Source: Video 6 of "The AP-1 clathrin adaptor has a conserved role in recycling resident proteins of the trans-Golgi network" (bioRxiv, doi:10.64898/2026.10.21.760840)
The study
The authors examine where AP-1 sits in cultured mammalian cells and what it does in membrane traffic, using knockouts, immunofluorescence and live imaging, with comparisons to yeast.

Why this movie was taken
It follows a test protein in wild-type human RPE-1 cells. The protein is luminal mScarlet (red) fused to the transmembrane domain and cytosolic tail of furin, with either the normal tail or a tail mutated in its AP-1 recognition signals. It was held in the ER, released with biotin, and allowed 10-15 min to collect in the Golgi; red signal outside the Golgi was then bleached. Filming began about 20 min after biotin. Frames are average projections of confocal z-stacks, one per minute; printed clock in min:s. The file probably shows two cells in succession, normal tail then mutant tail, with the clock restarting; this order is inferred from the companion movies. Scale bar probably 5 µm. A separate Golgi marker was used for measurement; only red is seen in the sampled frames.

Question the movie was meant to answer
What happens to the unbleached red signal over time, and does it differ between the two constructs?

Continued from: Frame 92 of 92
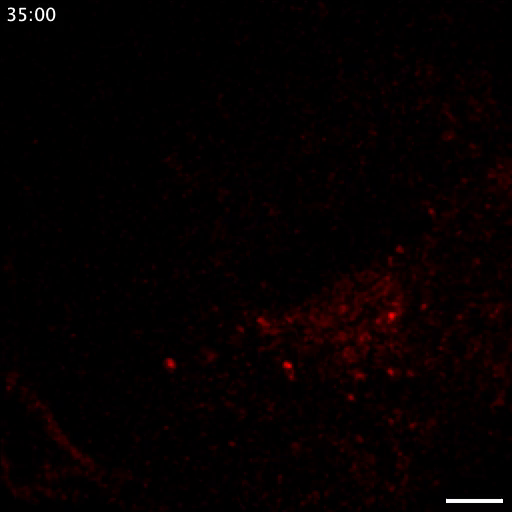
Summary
Furin-tailed cargo leaves the ER on biotin release, collects in the Golgi and then either stays, leaves, or leaves and returns. Its tail carries signals read by AP-1 and other sorting proteins.

In the normal-tail cell, the Golgi kept about three-quarters or more of its signal from 00:00 to 35:00. The loss was slow, about 5% by 13:00 and 15% by 25:00, and a fine haze built up in the surrounding cytoplasm while the probable nuclear area stayed dark. Elements appeared to join and part repeatedly, and the Golgi sent out thin tubules up to about 9 µm long, usually seen for only one frame. A longer-lived lower-tip tubule grew from 17:00 to 22:00 and had shortened to a knob by 27:00. Two small bodies off the upper edge held their place and behaved like tethered membrane. No carrier could be followed away.

In the mutant-tail cell, cargo also reached the Golgi but then drained. The Golgi lost about a quarter of its signal within five minutes and about 60% by 13:00, and little more after 24:00. Fine speckle spread through the cytoplasm, probably carriers, endosomes and cell surface.

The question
The normal-tail cargo leaves the Golgi slowly and only in part over 35 minutes, whereas about 70% of the mutant cargo leaves within 18 minutes and about 80% by 35. The normal-tail frames from 00:00 to 35:00 (11-46), set against the mutant frames from 00:00 to 35:00 (57-92), show this; title cards at frames 1 and 47 identify the constructs.

The movie answers clearly that these two cells differ. It answers only partly why. The loss argues against AP-1 being needed to export this cargo and favours tail-dependent retention or retrieval. A companion movie supports AP-1's part: in a cell lacking the AP-1 subunit µ1A, the Golgi lost about a quarter of its normal-tail cargo in ten minutes, against about 5% here. Other work likewise reports AP-1-dependent recycling to the Golgi [PMC11194673]. This movie cannot separate retention from retrieval, exclude other tail-binding proteins, or show cell-to-cell variation. Saturation of the brightest Golgi elements and clipping of dim signal make the rates approximate.

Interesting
1. The normal-tail Golgi repeatedly extends tubules but loses cargo only slowly, and its best-followed tubule shortened with no piece followed away. Tubules may often retract, or released cargo may return. The tubules and the slow leak are clear, the link between them is not. Imaging every second, with photoactivation of cargo in one tubule, would distinguish these.

2. The mutant cargo drains without long tubules in the frames after 00:00, so most may leave in small or very brief carriers. Confidence is low at one frame per minute, and dimmer cargo would hide tubules. Fast imaging of both tails in one cell, in two fluorophores, would test this.

3. Compact mutant-positive spots outlast the Golgi mesh, and one appears to move outward about 4 µm between 33:00 and 34:00. They may be endosomes holding cargo that left the Golgi or was taken up from the surface. I am moderately confident they are not fresh carriers. Endosome markers and surface-antibody uptake would identify them and their source.

